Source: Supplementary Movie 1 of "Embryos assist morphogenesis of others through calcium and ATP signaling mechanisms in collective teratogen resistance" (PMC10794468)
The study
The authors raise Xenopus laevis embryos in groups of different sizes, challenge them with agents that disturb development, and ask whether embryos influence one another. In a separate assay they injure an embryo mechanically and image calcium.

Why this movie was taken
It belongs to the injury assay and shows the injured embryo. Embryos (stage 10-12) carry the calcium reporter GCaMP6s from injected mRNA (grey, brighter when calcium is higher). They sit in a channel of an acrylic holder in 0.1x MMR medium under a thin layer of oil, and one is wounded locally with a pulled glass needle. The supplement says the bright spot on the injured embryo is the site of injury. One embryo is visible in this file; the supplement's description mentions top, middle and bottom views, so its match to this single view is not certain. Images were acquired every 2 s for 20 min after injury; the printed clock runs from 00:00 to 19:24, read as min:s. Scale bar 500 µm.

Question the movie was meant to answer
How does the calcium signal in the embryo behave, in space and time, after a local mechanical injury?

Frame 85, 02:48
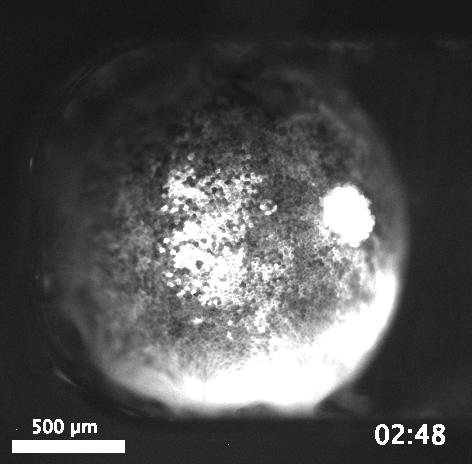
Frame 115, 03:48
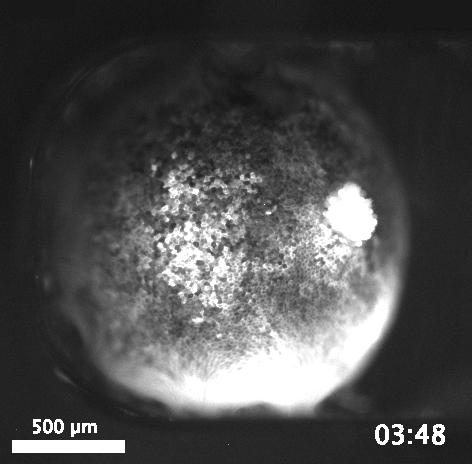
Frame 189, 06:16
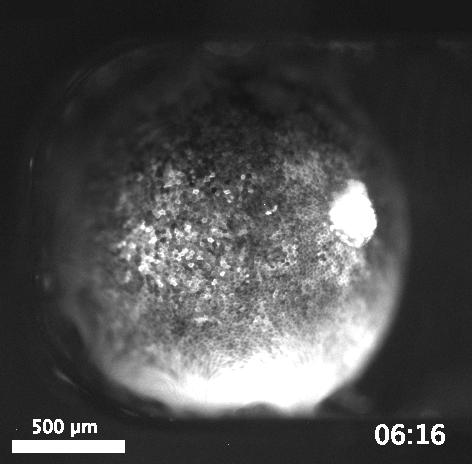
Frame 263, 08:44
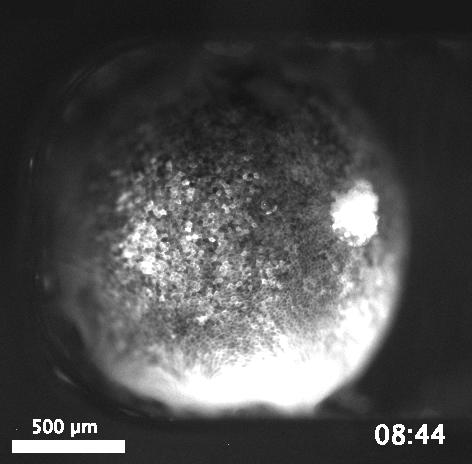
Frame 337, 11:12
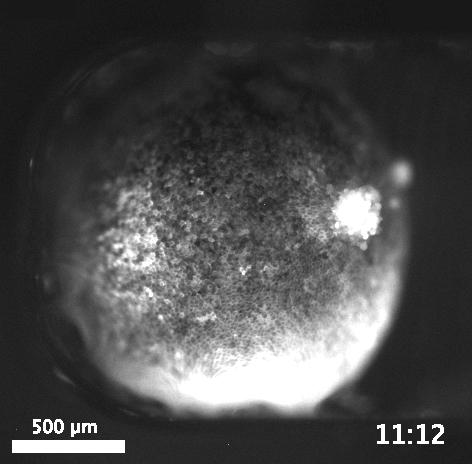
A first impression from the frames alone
A slow band of raised calcium crosses the far epithelium at under 1 µm/s, behind the fast wave. The notes describe the cluster's far edge creeping outward while the cluster clears. In the contact sheets both edges move the same way. The wound-facing edge retreats from the wound by very roughly 350 µm between 03:18 and 11:12, and the far edge advances by roughly 200 to 250 µm. These are my readings from the sheets, projected and foreshortened near the limb. Together the edges describe a slowly moving band, about ten times slower than the first wave and clearly slower than the fourth pulse. Slow calcium waves near 1 µm/s are a recognised class in other systems and have been proposed to spread mechanically from cell to cell. A mechanical relay is plausible here because the sheet is being pulled, but it is inference. Slow diffusion of a messenger, or staggered recovery of cells with different loading, could look similar.

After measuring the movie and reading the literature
Wound calcium wave brakes, then creeps on slowly
In the one injured frog embryo that could be measured, the wave of raised calcium ran to about 0.85 mm from the wound at 3-4 µm/s, then braked and crept on at about 0.7 µm/s for several minutes, as cells farther and farther out began to flash out of step with one another.

First, the limits. This rests on one injured embryo of one that could be measured well, and no test of cause was possible: ATP removal, gap-junction block and tension block are all missing.

A needle wounds one side of a gastrula-stage frog embryo and calcium rises across the epithelium. The first reader saw a distant bright cluster whose near and far edges both crept away from the wound, and suggested a slow calcium band relayed mechanically.

The outward creep is real. I tracked the tissue, warped every frame to a common reference, unwrapped the sphere and divided each place by its starting value. The first wave covers 425 to 825 µm at 3.5 µm/s, then brakes. Beyond 900 µm the leading edge moves at 0.77 µm/s and the regional trailing edge at 0.61 µm/s. Seven choices of geometry or sector give 0.66-0.84 µm/s, though the upper sector is weak.

Single sites answer the reader's refuter. Far sites do not all rise together: median onset climbs from 142 s at 850 µm to 581 s at 1150 µm (rho 0.67, n = 136 beyond 900 µm; 0.47 by a haze-free measure). Flash half-widths are alike near and far. Neighbours flash with low synchrony in the slow phase (0.15, 184 pairs, against 0.60 in the first wave), but near sites also lose synchrony with time (0.17), so that is not special to the band. The rear is incomplete too: in the band zone active sites fall only from 0.44 to about 0.25. It is better called a slow front with partial recovery, and it continues the first wave rather than following behind it.

The cause is inference. Diffusion of a wound signal such as ATP fits the slowing, with D near 330 µm²/s, and added ATP does raise calcium in the paper. But a sharp two-speed break fits better, added ATP gives a plateau rather than brief flashes, and receiver timing did not order by distance. A switch from cell-coupled to diffusible spread is the main rival. The mechanical relay is weakened: most of the 8% stretch was over by 128 s, minutes before the far sites fired.

Movie 2 is the same embryo. In movie 3 the other injured embryo shows no match, in a weak test, and one of five receivers shows a similar braking front.

The paper reports one speed per embryo and kymographs of receivers only. The nearest known case is the fast-near, slow-far wave of astrocytes; fly discs have waves at 0.76 µm/s. This is a new case of a known kind.

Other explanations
1. Two modes: a regenerative, cell-coupled fast wave ending near 0.85 mm, then paracrine recruitment beyond. About 28%. For: the sharp break fits best; synchrony falls. Against: synchrony also falls with time in the near zone; no block experiment.
2. Mechanical relay (first reader's leaning). About 7%. Against: the band zone stretched about 8% along the axis, 6.7 of 7.9 points by 128 s, flat by 160-220 s; displacement 30 of 46 µm by 128 s, while the median far site started at 370-580 s. For: the zone that stretches lies roughly where the front slows, and a delayed response to stretch is not excluded.
3. Regional difference in tissue sensitivity or reporter loading that sets where the front slows. About 7%, untested; movie 4's straight-edged bright block shows response can be patchy.
4. Only the later wound pulses arriving. About 5%. Pulse 2 fades by about 500 µm; pulse 3 reaches about 700 µm by 8.5 min. The far edge (thr 1.3) had gone from 912 µm (150 s) to 1062 µm (390 s) before pulse 3. It may still help the 8-10 min rise.
5. Far cells rise together and only decay differs (the stated refuter). Under 2%: onset is graded (rho 0.67, n = 136) and flash width equal.
6. Drift, haze or unwrapping artefact. Under 2%.

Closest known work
NEAREST: PMC5640625 (opened, passages): mechanically stimulated astrocytes; fast persistent proximal wave via gap junctions (22.6 µm/s), slower transient distal wave via ATP diffusion (9.3 µm/s). Same: two speeds, proximal/distal split. Differs: culture, about 0.2 mm, seconds. What is left as new: in 1 whole Xenopus embryo, a five-fold slowing near 0.85 mm and a phase of several minutes at about 0.7 µm/s.
PMC13738708 (opened, abstract only): endothelial wound front progressively slows and ends at 197 µm, consistent with ATP diffusion. Differs: ends rather than creeping on.
PMC4980486 (opened, passages): Drosophila wing disc waves at 0.76±0.42 µm/s after mechanical stress. Same speed; other tissue.
PMC10918254 (opened, passages): Xenopus gastrula wound calcium wave, described as undamped; actin wave 12-27 µm/s. No slow phase in the passages read.
PMC6409003 (opened, passages): corneal endothelial wound wave with oscillating cells; ATP diffusion considered. No slow front found in the passages.
PMC12516192 (opened, passages): Xenopus epithelial contraction by extracellular ATP; no calcium wave kinetics found.
From memory, leads only: Jaffe's slow calcium waves near 1 µm/s; two-phase wound responses in fly pupae. Searches did not bring up an openable paper.

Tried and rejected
Simple drift: tissue moves up to about 45 µm towards the wound, mostly by 130 s, opposite to the band. Linear (rms 81 µm) and square-root (49 µm) fronts fit worse than broken-line or burst diffusion. Different decay times: flash widths are equal. Geometry: centroid 0.66-0.84 µm/s throughout. Movie 2 as replicate: same embryo. Receiver onset against straight-line distance: no clean order, and the nearest bin started later than the next; sites unregistered. My earlier argument that the receiver lights up over the same minutes is therefore withdrawn as support. Loss of synchrony as a signature of distance: weakened, since near sites also lose it with time. Two scripts failed on library versions and were rerun.

